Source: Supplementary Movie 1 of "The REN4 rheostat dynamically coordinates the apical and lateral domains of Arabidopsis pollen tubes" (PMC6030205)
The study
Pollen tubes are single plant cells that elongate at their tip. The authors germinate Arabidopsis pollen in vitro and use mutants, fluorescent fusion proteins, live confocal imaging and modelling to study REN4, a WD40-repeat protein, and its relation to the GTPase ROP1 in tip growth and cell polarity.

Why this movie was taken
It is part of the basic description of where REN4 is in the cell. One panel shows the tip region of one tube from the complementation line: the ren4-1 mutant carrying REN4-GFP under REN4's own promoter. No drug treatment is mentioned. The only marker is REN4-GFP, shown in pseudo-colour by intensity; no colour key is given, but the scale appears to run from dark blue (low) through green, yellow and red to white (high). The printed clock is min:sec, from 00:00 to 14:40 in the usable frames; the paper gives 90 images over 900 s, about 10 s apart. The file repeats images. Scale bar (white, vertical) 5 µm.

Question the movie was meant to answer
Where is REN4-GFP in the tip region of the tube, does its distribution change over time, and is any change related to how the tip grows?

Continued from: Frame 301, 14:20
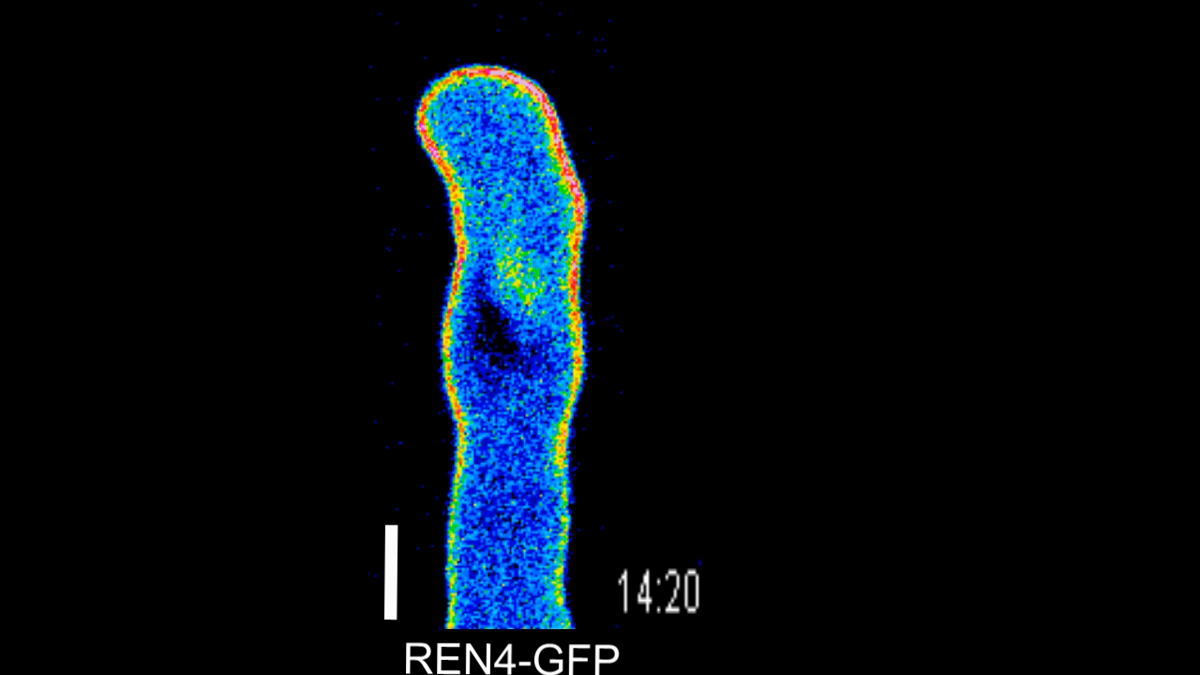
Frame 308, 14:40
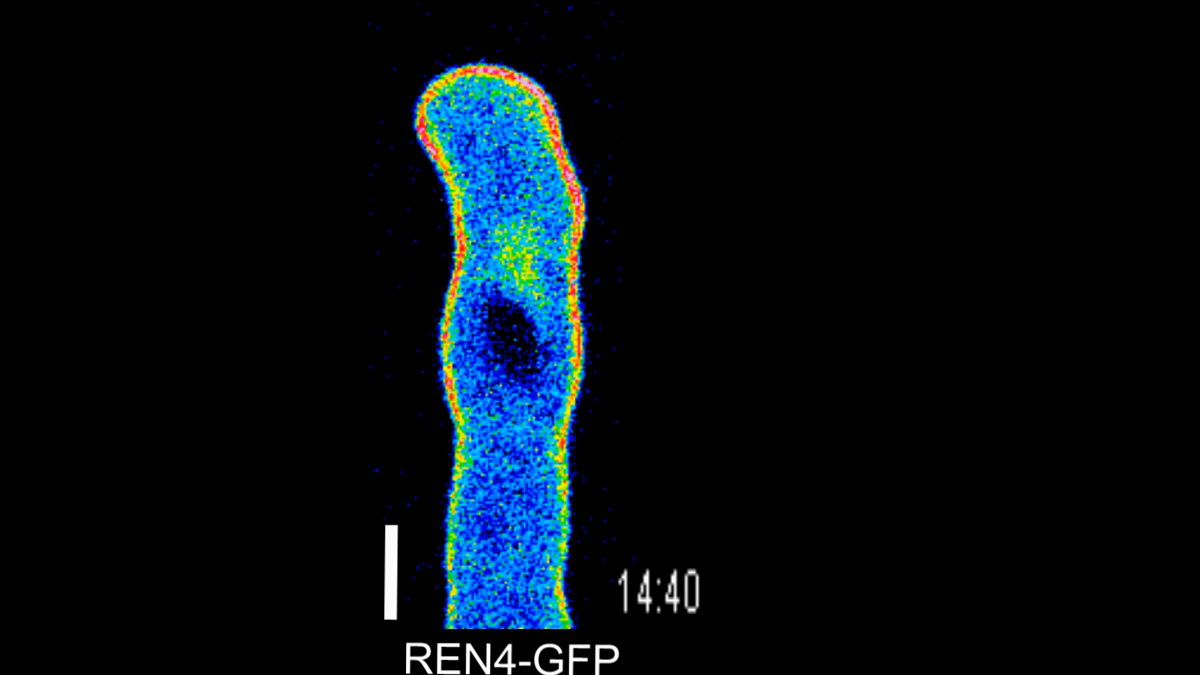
The tube ends the recording still arrested, with REN4 held over its whole apical membrane. The tip moves no more than about 0.1 µm in these 20 s, and REN4-GFP lines the dome without a gap, nearly 4 min after full coverage. The cytoplasm just beneath the dome looks slightly grainier at the end, perhaps early internalisation, but one frame cannot establish that, and a second clearance or restart is not seen.

Internally, the bright shank body moves about 1 µm forward, while the signal-poor body looks larger and rounder close behind it, probably by rotating or moving into focus. This still fits a male germ unit; a vacuole remains possible.

Overall, REN4 flanks the growing apex, closes over it as growth passes its peak and before it stops, and once left it before growth resumed. This fits REN4 as a dynamic brake on tip growth, but whether it acts by limiting active ROP1 is not tested: without a ROP1 marker or perturbation the movie shows correlation, not cause.

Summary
A pollen tube elongates by secreting membrane and wall material at its dome while turgor stretches the soft wall. Earlier work shows that active ROP1 directs this secretion and must be confined. Here REN4-GFP, the only labelled protein, shifts between two membrane patterns as the tube grows in pulses, gaining nearly 10 µm.

At 00:00 REN4 lines the flanks but not the outermost apex. The tube accelerates, with REN4 trailing the dome, to about 3 µm/min at 02:30. REN4 then sweeps over the apex from one shoulder by 03:00, as growth slows, and the tube stalls. Apical REN4 peaks near 04:50 and leaves the dome between about 05:00 and 06:30. Elongation resumes about 40 s later, from about 07:10. REN4 returns to one shoulder from about 08:10, and the tip swings away from that side around 10:00. REN4 closes over the dome between 10:30 and 10:50, just after the fastest growth (about 3.5 µm/min). The tube stops by about 11:00, and coverage and arrest persist to 14:40. The source of apical REN4 is unresolved: the first covering looks like spread along the membrane, and cytoplasmic changes only partly match exchange with an internal pool.

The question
The movie answers clearly for location and change over time. REN4-GFP lies at the cell edge, consistent with plasma membrane, plus a weaker cytoplasmic signal. It leaves the apex unenriched during elongation (00:00, 09:20) and covers it during arrest (03:40, 12:40, 14:40).

The relation to growth is answered partly. REN4 enters the dome at the growth peak and before each full stop; its single observed clearance precedes restart. Absence is therefore not simply a result of fast growth, since the cleared apex stayed still for about 40 s. A brake on growth fits, but one tube without a ROP1 marker or perturbation shows correlation only. How REN4 acts on ROP1 is not simple: in the companion movie of one tube with CRIB4-GFP (active ROP1) and REN4-RFP, both are low at the apex during fast growth, and both rise there and pulse nearly together when growth slows. Active ROP1 was thus not low whenever REN4 was present. REN4 may be recruited where active ROP1 builds up and then help remove it.

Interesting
1. REN4 returned to one shoulder more than a minute before the tip turned away from it (08:10 to 09:50). Local REN4 may steer growth. Equally, active ROP1 is known to move to the new growth site before a turn (PMC5698331), so an earlier ROP1 shift could set both. I am fairly sure of the order in this tube, unsure of cause. Test: image REN4 with an active-ROP1 reporter in many turning tubes, and recruit REN4 optogenetically to one shoulder.

2. REN4 left the dome about 3 min after first covering it, but stayed nearly 4 min the second time with no decline. Release may await a signal, such as calcium or endocytosis, rather than a timer. Confidence is low with two cycles. Test: longer recordings with a calcium sensor, FRAP, and acute endocytosis inhibition.

3. A REN4-GFP-bright body led a signal-poor body back and forth, even during arrest (11:00 to 14:40). They are probably vegetative nucleus and sperm cells, since the nucleus usually leads (PMC8062503) and sperm cells move back and forth (PMC7921805); that would imply nuclear REN4. A vacuole or endomembranes remain possible. The coupled motion is clear, the identity uncertain. Test: co-image nuclear, sperm and tonoplast markers.

